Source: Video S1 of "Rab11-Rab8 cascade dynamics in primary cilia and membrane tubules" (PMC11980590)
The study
Rab11 and Rab8 are small GTPases of membrane traffic, linked by Rabin8, the exchange factor that activates Rab8. The authors tag these proteins with fluorescent markers and film them in human hTERT-RPE1 cells, to learn how they behave on cilia, vesicles and long tubular membranes.

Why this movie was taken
It goes with a comparison of cells given DMSO (control) or cytochalasin D, an actin-depolymerizing drug. This file is probably the DMSO control, but the frames carry no treatment label. Cells stably express GFP-Rab11a and doxycycline-inducible tRFP-Rab8a. By the paper's figure colours, green should be Rab11a and magenta Rab8a; white is overlap. Left: overview with a boxed region. The next three panels appear to enlarge the box: magenta alone, green alone, merge. Live super-resolution imaging (Elyra 7, SIM2), probably a single plane with both channels captured simultaneously. The printed clock runs from 0.00 to 40.00 s, about 0.1 s per distinct frame. Scale bar length is not stated.

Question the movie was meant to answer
What do the structures carrying each protein look like, how do they move, and do the two signals share structures or stay separate?

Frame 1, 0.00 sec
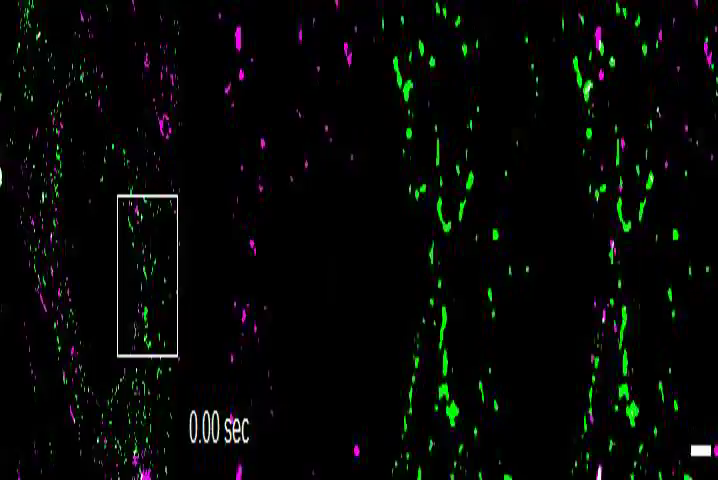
This RPE1 cell is sorting recycling membrane among compartments marked by two small GTPases. Rab11a marks recycling endosomes, which gather returning cargo and send it out again as vesicles and tubules; Rab8a acts on later carriers bound for the plasma membrane or cilium. In other work, Rabin8 binds Rab11 membranes and activates Rab8 (PMC3555711), so the two Rabs could share a membrane during the handover. Motors haul such carriers along microtubules, while actin and myosin V can tether, move or help cut them. The movie tests whether the two Rabs travel together or apart, presumably with actin intact if this is the control.

At the start, both populations crowd the cytoplasm around an empty oval that is probably the nucleus. In the boxed region, Rab11a occupies small vesicles and several elongated or hooked tubules, some lined up end to end as if along a shared track, probably microtubules. The panels appear squeezed sideways about 2.5-fold, so compact vesicles look like short rods, and only the long or bent structures are safe to call tubules. Rab8a sits on fewer, mostly compact structures, plus a ring-like one outside the box that may be a larger vacuole. Most structures carry one signal; a few overlap or touch, which could be shared membrane or mere proximity. The long Rab11a tubules show little Rab8a. Whether any of them move, a single frame cannot say.

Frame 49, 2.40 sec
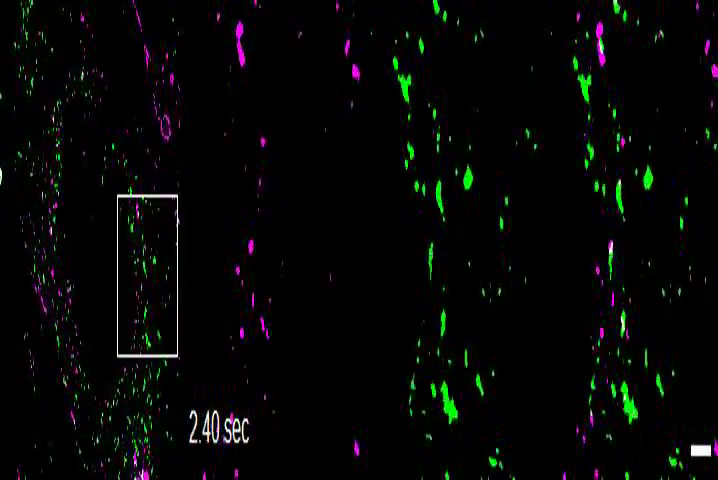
The Rab11a endosomes are remodelling within fractions of a second while staying on roughly the same paths. The long lower tubule is replaced by short pieces by 0.8 s, is long again at 1.6 s, then shortens by 2.4 s. Pulling by microtubule motors against membrane tension, with fission and fusion, could do this, but so could a tubule tilting out of the thin focal plane. The hooked tubule straightens and shortens, and its neighbour becomes compact only at the end. The large lower cluster barely shifts, as if tethered, while small vesicles nearby come and go too quickly to follow individually.

Rab8a also marks tubules: above the box, a long, thin one becomes clear by 2.0 s, near the persistent ring. Inside the box, one Rab8a spot repeatedly sits at the end of a small Rab11a structure and overlaps it at 2.4 s. That makes chance passage less likely and fits adjoining domains or docked carriers, but does not show Rab11a handing over to Rab8a.

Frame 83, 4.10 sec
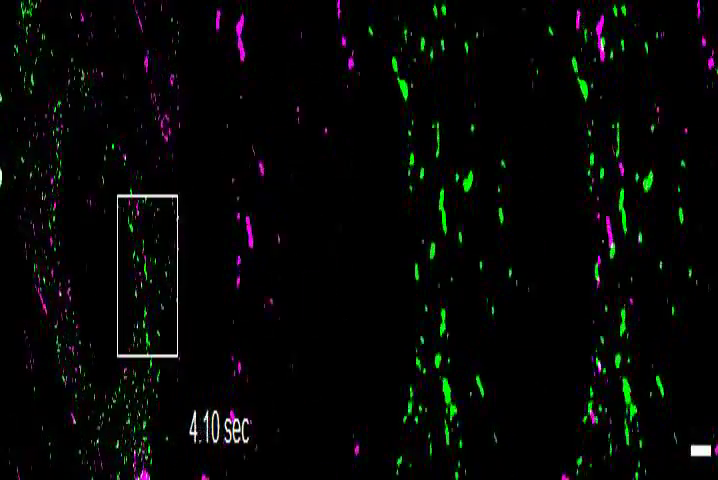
The adjoining Rab8a and Rab11a structures inside the box stay together through this whole interval, and the Rab8a part changes shape. It caps the upper end of a Rab11a structure at 2.4 s, when the Rab11a part is longer. The Rab11a part is compact by 2.7 s, and from 3.6 to 4.1 s Rab8a lengthens into a short tubule pointing away from it, with little overlap left. Staying paired for 1.7 s favours a physical link over chance crossing. A motor pulling a Rab8a tubule from a shared or docked membrane is one guess; a Rab8a tubule tilting into focus is another. Rab11a is not visibly converting to Rab8a.

Higher up, a Rab8a spot that has sat beside a thin Rab11a strand leaves it after 3.6 s and slides down to the upper end of the long central Rab11a tubule by 4.1 s, so a Rab8a carrier can switch Rab11a partners within half a second.

Elsewhere, Rab11a membrane keeps reshaping in place. The lower cluster looks divided at 2.7 s, rejoins, then draws out along the row of endosomes, so it is anchored but not static. A short rod beside it hardly moves, suggesting tethering is selective. The long Rab11a tubules still lack Rab8a along their length.

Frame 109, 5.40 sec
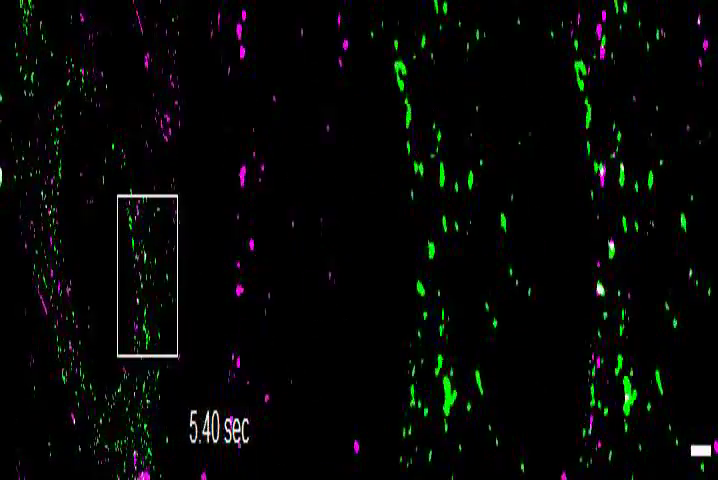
Rab8a membrane severs near its contact with Rab11a. The Rab8a tubule that had lengthened away from its Rab11a partner parts between 4.2 and 4.3 s: one piece stays as a cap overlapping the Rab11a structure through 5.4 s, while the far piece runs steadily up the row and reaches another Rab11a spot by about 5.2 s. The far piece can be followed without a gap, so loss of focus is an unlikely explanation for the break. Extension, break and departure fit motor pulling followed by fission. The retained cap strengthens the case for a lasting link.

A second pair, just below, goes from touching to largely overlapping by 5.2–5.4 s, so some membranes may carry both Rabs, or lie closer than the optics can separate.

Rab11a membrane also divides: the central tubule is longest at 4.6 s, then two pieces by 4.8 s that stay apart. A separate Rab8a spot sits at this tubule's upper tip, away from the break. The upper tubule curls into a hook, while the lower cluster draws out a tail and compacts again, still anchored.

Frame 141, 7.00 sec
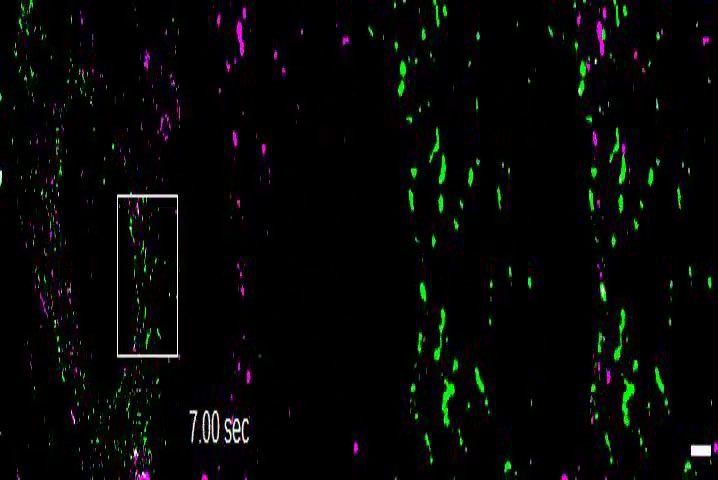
Rab8a is parting from some Rab11a neighbours while holding on to others, so these contacts differ in how long they last. The capped Rab11a structure overlaps Rab8a strongly at 6.2–6.4 s, then only weakly, and by 7.0 s keeps almost no Rab8a signal. The pair just below stays joined throughout, although its Rab8a has thinned to the upper edge by the end. Higher in the row, the Rab8a carrier that broke away earlier pauses on Rab11a from about 5.5 to 6.4 s, then has run on up the row by 7.0 s, as if pulled off by a motor. Departing carriers, Rab8 leaving the membrane after GTP hydrolysis, or movement out of focus could each explain the losses at the capped structure.

The Rab8a spot at the tip of the central Rab11a tubule does the opposite: it stays on the tip and climbs with it from about 6.4 s, which fits a docked carrier or a tip domain.

Rab11a membrane meanwhile reorganises without obvious Rab8a: the lower cluster extends upward at 5.6 s and a piece separates by 6.0 s, leaving the cluster anchored. Just above, short Rab11a pieces become one longer tubule by 7.0 s, probably by fusion or stretching. The upper hook breaks into two compact bodies.

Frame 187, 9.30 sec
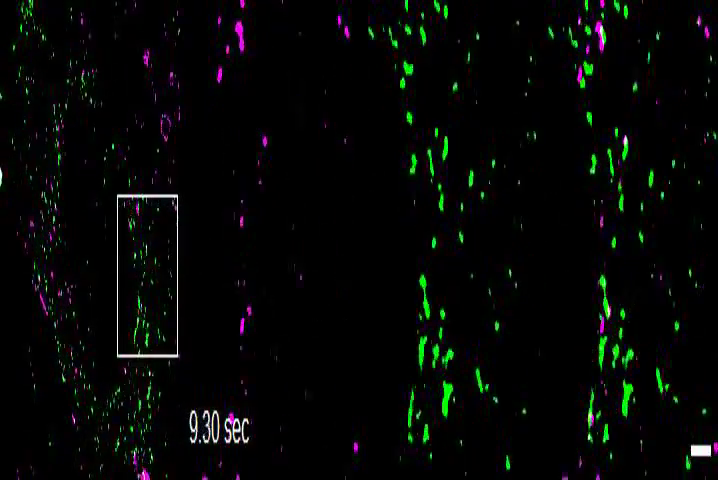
Rab8a carriers now travel along the row and meet Rab11a membranes in turn, so the contacts look like stops on a shared track. The Rab8a carrier that had left its Rab11a neighbour by 7.0 s moves on to the next Rab11a structure, overlaps it at 7.8–8.6 s, then slows almost to a halt and sits beside it at 9.3 s. Two Rab8a spots near the lower cluster barely move until 7.8 s, then advance the same way together. They overlap Rab11a fragments at 8.6–8.9 s without stopping. Direction and steadiness, at roughly one scale-bar length per second, favour motors on a microtubule over diffusion; whether kinesin or dynein is unknown. Slowing at one contact suggests docking, though merging is unproven.

The lower of the two pairs, joined since about 5 s, overlaps strongly until 8.2 s, loses its Rab8a by 8.4 s, then extends a Rab11a tail that touches an arriving Rab8a spot by 9.3 s, supporting reversible contact. The formerly capped Rab11a structure above it stays in focus as a compact body and does not regain Rab8a. The Rab8a spot at the central tubule's tip keeps moving with that tip. The tubule above the lower cluster breaks into short pieces from 8.6 s, probably by fission, while the cluster extends briefly and retracts, still anchored.

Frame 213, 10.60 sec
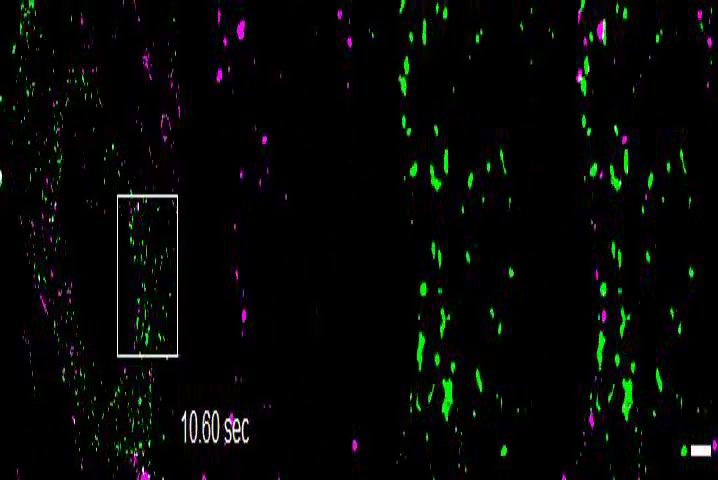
Carriers are now meeting without obviously merging. The Rab11a tail that reached the Rab8a spots is still extended at 9.5 s, but is gone by 9.8 s, leaving a compact body. The two travelling Rab8a spots stay where they were, nearly halted, so the contact did not drag them back; the tail was retracted or cut. By 10.6 s one larger Rab8a spot replaces the pair, through fusion, close overlap, or one leaving focus. Another small Rab8a spot lies against the Rab11a body by 10.2 s.

Rab11a carriers also move: one slides along the row toward the lower cluster, touches a stationary Rab11a vesicle at 10.2 s, and the two lie side by side from 10.4 s, resembling motor transport ending in tethering. Higher up, the Rab8a spot that has ridden on the central Rab11a tubule's tip stays put as the tubule drops slightly away after about 9.8 s, ending some 5 s of close contact. Weaker Rab8a signal lies over the tubule itself only around 10.0–10.2 s. Near the top, the carrier that halted earlier still waits beside Rab11a. The lower cluster remains anchored, while the tubule beside it stretches at 9.5 s and then shortens.

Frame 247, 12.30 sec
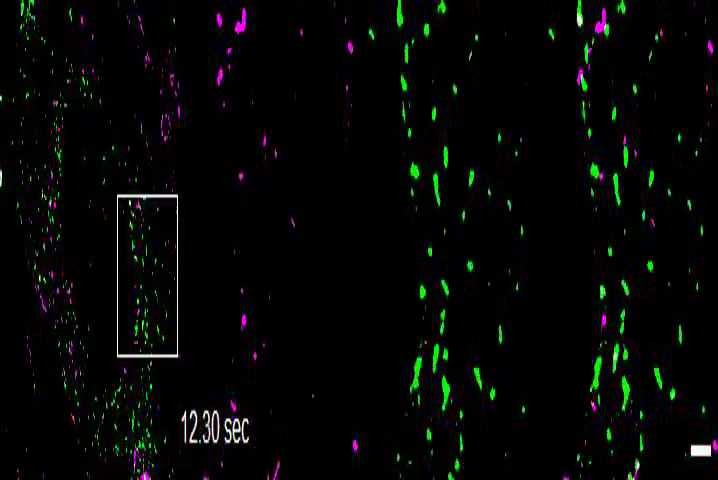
Rab8a membrane now settles on a newly assembled Rab11a tubule while that tubule keeps its identity. Between the lower cluster and the longer tubule beside it, small Rab11a pieces give way to a short rod by 11.2 s, which then thickens, probably by fusion or stretching, though a rise into focus is possible. A small Rab8a spot overlaps its lower end from about 11.4 to 12.0 s, and weaker overlap remains at 12.3 s. The signal stays at one end, which fits a Rab8a subdomain or docked carrier better than conversion of the whole tubule.

The large halted Rab8a spot hardly moves. It briefly stretches to touch the tubule below at 11.2 s, but stays behind when that tubule shifts away and tilts by 12.3 s, so this contact is weak or transient.

The lower cluster shrinks abruptly between 11.4 and 11.8 s, so its anchored core can shed membrane or tilt partly out of focus. Higher up, a hooked Rab11a structure straightens into a long tubule by 12.0 s, as motor pulling might do, with no obvious Rab8a along it.

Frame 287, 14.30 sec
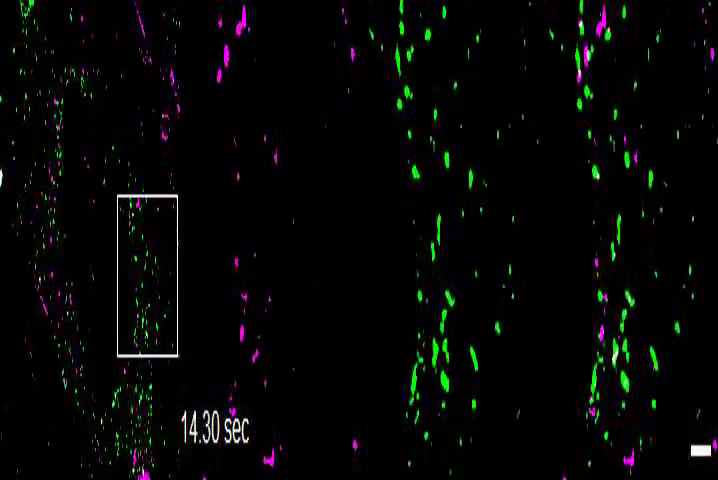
A Rab11a structure and its Rab8a partner stay associated while their neighbours move, which strengthens the case for a lasting link. The Rab11a rod that gained Rab8a signal at about 11.4 s still carries it at 14.3 s. The overlap is strong at 12.6–13.6 s, weakens at 14.0 s and then recovers, always over part of the rod. A Rab8a subdomain or docked carrier fits better than steady conversion, though the optics cannot prove one shared membrane.

The large Rab8a spot stretches and drifts slightly toward this rod, overlapping a small Rab11a fragment at 12.6 s and 14.0 s. Higher up, a Rab8a spot repeatedly overlaps a stationary Rab11a vesicle, so brief contacts coexist with the lasting one.

Rab11a also moves without obvious Rab8a: a tubule slides about its own length along the row, fastest between 12.6 and 13.0 s, and nearly reaches a stationary Rab11a piece, probably by motor hauling. Of the two large bodies flanking the rod, one compacts in place, while the other shortens and then reappears as a long, thin tubule by 14.3 s.

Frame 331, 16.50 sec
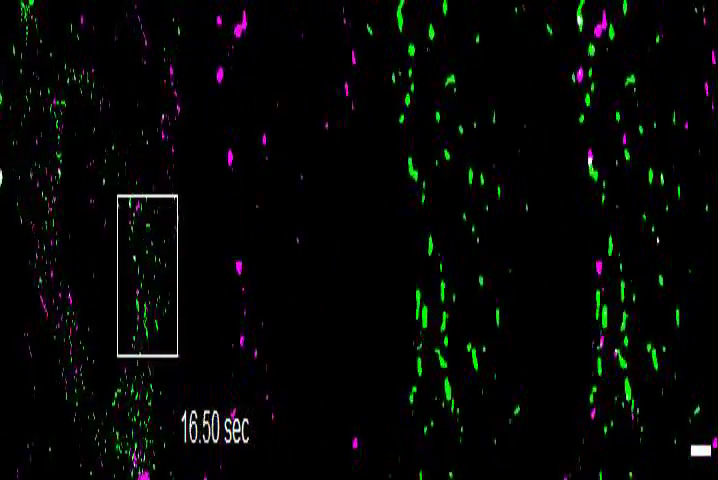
Rab8a has now parted from the Rab11a rod that carried it for about 3 s, so I overstated that contact as lasting. By 14.6–15.0 s the rod becomes part of a longer, slanted Rab11a tubule, probably by fusion, with little Rab8a left. The tubule stays long through 15.4 s, then breaks into end-to-end pieces by 15.8 s, again without obvious Rab8a at the break.

The halted Rab8a spot next to it overlaps an adjacent Rab11a structure strongly at 15.4–15.8 s. The Rab11a body then lies further up the row, leaving a smaller Rab8a spot below its end by 16.5 s. This fits docking and release better than steady Rab11a-to-Rab8a conversion.

A fuller overlap persists near the top of the box. Rab8a and Rab11a came together there at about 11.6 s and, after partly separating around 14 s, most of that Rab8a lies within one Rab11a structure again, almost all of it at 15.5–16.5 s. It covers only about 40% of the Rab11a area, which fits a local Rab8a domain on a Rab11a membrane or a tightly docked carrier.

Below this, a Rab8a carrier travels down the row from 15.0 to 16.2 s, then slows where its edge overlaps the stationary Rab11a vesicle, resembling motor transport followed by capture. A two-part Rab11a tubule also separates by 14.6 s: one part stretches away, while the other stays behind and compact.

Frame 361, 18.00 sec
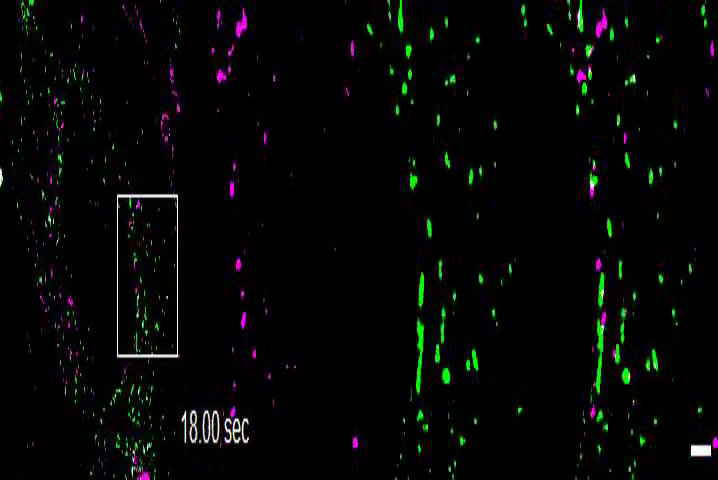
Rab11a membrane is assembling into a long tubule along the row, probably by end-to-end fusion, although alignment within the focal plane could mimic it. The two rods that lay side by side at 16.5 s give way to one row by 17.5 s. By 18.0 s the pieces below have become a straight, much longer tubule, with a shorter one just above it. A Rab8a spot moves up the row, overlaps the assembling membrane at 17.8 s and sits at the gap between the tubules at 18.0 s. Rab8a covers little of either, so a docked carrier or local domain fits better than conversion.

Higher up, the Rab8a carrier I described as captured overlaps its Rab11a vesicle almost fully at 16.8–17.0 s, then emerges on the far side, still touching. Slow passage with a temporary hold now fits better.

The lower cluster joins into a long tubule at 16.8 s, then by 18.0 s leaves a round body and a smaller piece above, beside a small Rab8a spot. Retraction and fission are likely, but Rab8a's role in the break is unproven.

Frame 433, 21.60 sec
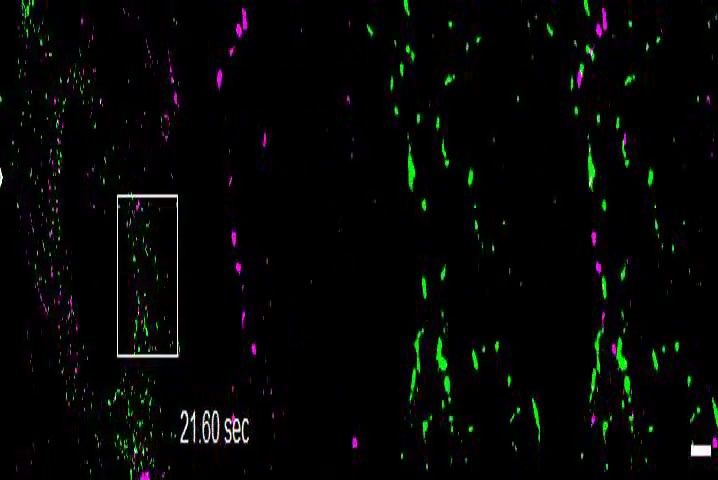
The long Rab11a tubule was a brief assembly: by 18.6 s shorter pieces replace it, one probably hauled down the row, and by 19.2 s that one is fragmenting too. Fission under motor pull is likely, though tilting out of focus could contribute. By 21.6 s small pieces again align into thin tubules nearby, so Rab11a membrane cycles between the two forms.

Near the top, the longest and fullest Rab8a–Rab11a overlap so far ends abruptly: Rab8a disappears between 18.0 and 18.5 s after more than 6 s, while the Rab11a tubule it lay on stays in focus and unchanged for another second. Rab8a dropping off the membrane or a docked carrier leaving would fit; loss of the whole structure from focus would not.

The Rab8a spot at the former gap hardly moves. It overlaps a small Rab11a fragment strongly at 20.4 s, then is almost alone from 21.0 s, most simply by separation. Higher up, the Rab8a carrier leaves its Rab11a vesicle, travels down the row until 19.8 s, pauses until 21.0 s, then nears a second Rab8a spot, which waits just above the former tubule. This supports temporary holding during motor transport. The vesicle stays behind and lengthens.

Beside the lower cluster, another Rab8a spot stays put while Rab11a membrane stretches and joins around it. The two overlap in part, on and off, until about 20.7 s and then only abut, suggesting tethering at a shared site.

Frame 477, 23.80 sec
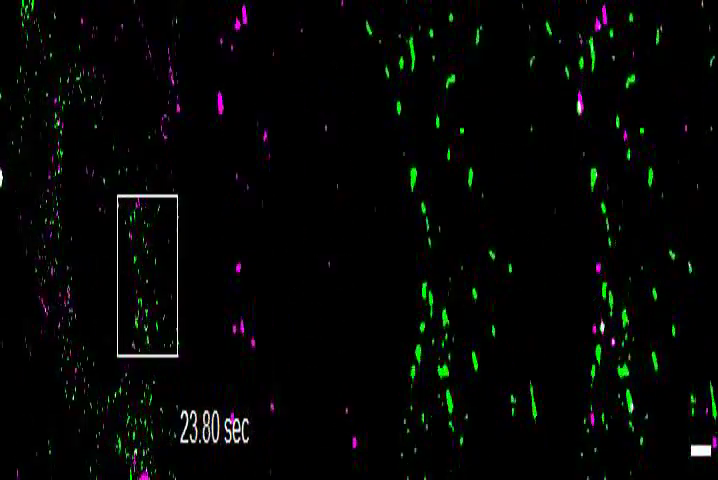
A Rab8a carrier has now caught up with the Rab8a spot that waits near the upper end of the row, and membrane moves on from the meeting. They touch by 22.0 s, lie side by side as one broad or two-part body until 22.8 s, and look like a single spot at 22.9–23.0 s. At 23.1 s a Rab8a piece appears at the far end of a Rab11a rod that briefly bridges it to the waiting spot. The piece then runs down the row, free of Rab11a by 23.3 s, while the waiting spot stays put, no larger than before. A stop followed by departure therefore fits better than permanent fusion, although brief fusion and re-fission cannot be excluded.

Lower in the row, the Rab8a spot at the former gap moves onto a small Rab11a piece by 22.0 s and still overlaps it at 23.8 s, when the departing Rab8a piece has drawn up beside it. The long tubules nearby meanwhile break into short pieces, so this pairing outlasts its surroundings, as a shared membrane or docked carrier would.

A thin Rab11a tubule, with no obvious Rab8a, climbs the row from about 22.7 s and apparently reaches a stationary Rab11a vesicle as a string of pieces by 23.8 s. Traffic therefore runs both ways, suggesting opposing motors or mixed microtubule polarity. Higher up, a Rab8a body that has waited in place for some 15 s sets off after 23.4 s and reaches another Rab11a vesicle, while the vesicle that had lengthened compacts in place.

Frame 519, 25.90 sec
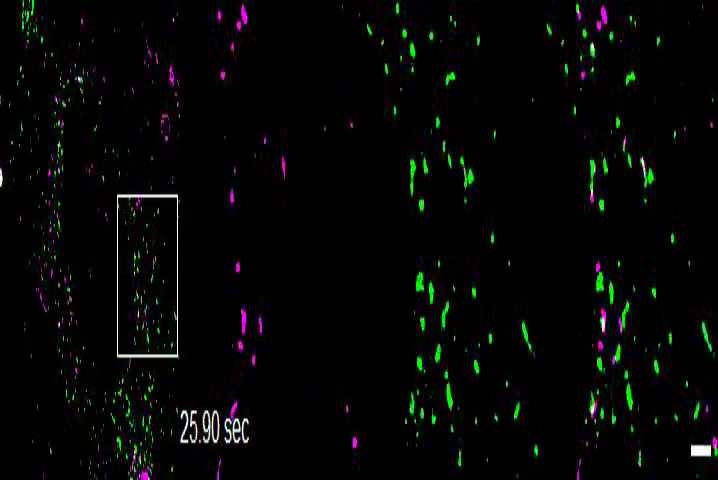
Rab8a carriers are running down the row at different speeds and overlapping Rab11a membranes on the way. The Rab8a body that had reached a Rab11a vesicle at 23.8 s moves on without it, so that was a brief stop. It overlaps the next, larger vesicle at 25.2–25.6 s and reaches its lower end by 25.9 s. On a neighbouring path, a Rab8a tubule travels steadily from 24.8 s, as motors would drive it, and partly overlaps a thin Rab11a strand by 25.9 s; shared membrane or parallel tracks could explain this.

Lower down, two Rab11a bodies join into an arch by 24.5 s, compact into one large body at 24.8 s, then separate by 25.2 s. Brief fusion and fission or close contact fits. The waiting Rab8a spot stays put while this membrane reaches it, overlaps at 25.2–25.6 s and withdraws. Below, the paired Rab8a–Rab11a structure stretches and weakens around 25.2 s, but overlap returns, so this association persists for nearly 4 s without visible conversion.

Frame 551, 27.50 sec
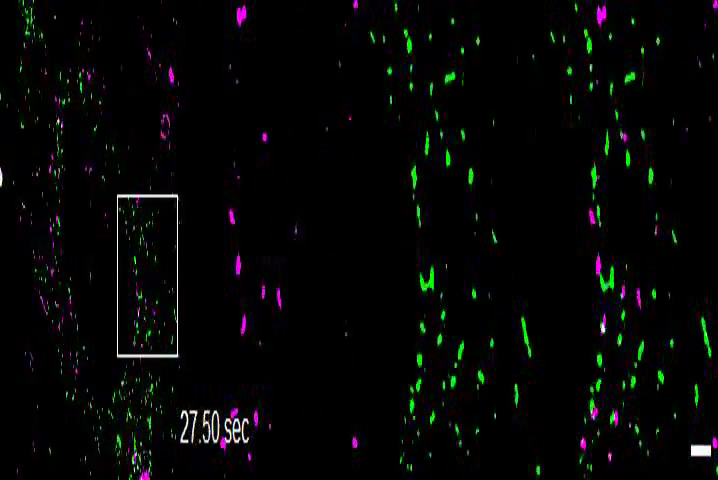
Rab8a and Rab11a tubules now separate while using what looks like the same track. The thin Rab11a strand overlapping the travelling Rab8a tubule at 25.9 s probably becomes the Rab11a tubule that darts ahead by 26.2 s, with little Rab8a, and gives way to small pieces by about 26.7 s. The Rab8a tubule follows more slowly but steadily until 27.5 s, and the compact Rab11a body stays behind. Different speeds on one path suggest separate carriers with their own motors, so lasting shared membrane now looks unlikely here.

The Rab8a spot leaving the larger vesicle overlaps a small Rab11a fragment at 26.2–26.4 s, sheds it, halts at about 26.6–27.2 s and then turns back, climbing again by 27.5 s. Vesicles carrying both dynein and kinesin pause and reverse in this way in a purified system (PMC10662051), so opposing motors on one carrier are a likely cause. At the row's lower end, a Rab8a tubule climbs inward until about 27.0 s and halts as a compact spot, so Rab8a also runs both ways.

The waiting Rab8a spot stays put while two neighbouring Rab11a bodies join into a U by 27.5 s. The long-lived pair below fluctuates but still overlaps, now over 5 s without conversion.

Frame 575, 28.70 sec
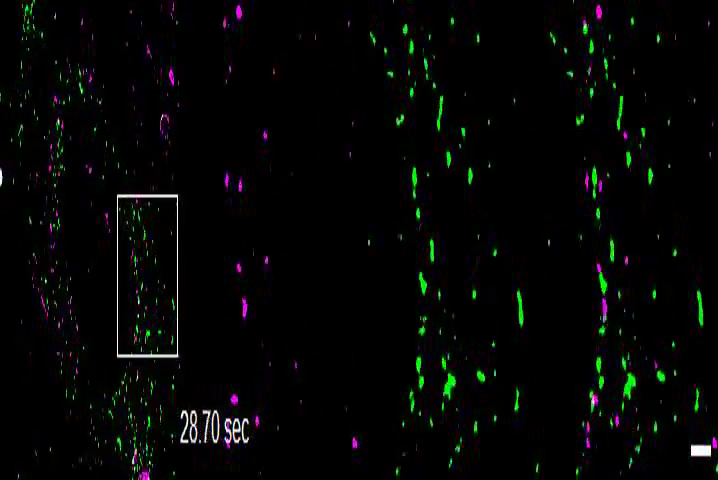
Both Rabs now release carriers from one meeting site, but as separate cargo. The waiting Rab8a spot stretches and becomes two-part by 27.7 s, and one piece moves up the row, overlaps a stationary Rab11a vesicle at about 28.1–28.4 s and reaches the flank of the larger vesicle above by 28.7 s. The carrier that had just turned back climbs ahead of it to the opposite flank, so two Rab8a carriers follow the same course a fraction of a second apart. A smaller Rab8a spot stays behind. Next to it, the Rab11a U splits by 27.9 s: one arm climbs the same way as a rod without Rab8a, while the other compacts against the remaining spot. Motor pulling with fission fits both, and the site looks like a tethering point.

The pair below overlaps strongly until about 28.3 s, then Rab8a lengthens and shifts upward with little Rab11a left by 28.7 s. After over 6 s, this contact too looks reversible; separation is likelier than conversion, though local Rab11a loss is possible.

On the neighbouring path, the Rab8a tubule rounds up at 27.9 s, then runs on without Rab11a. Near the row's lower end, Rab11a rods join into a large body, again without obvious Rab8a.

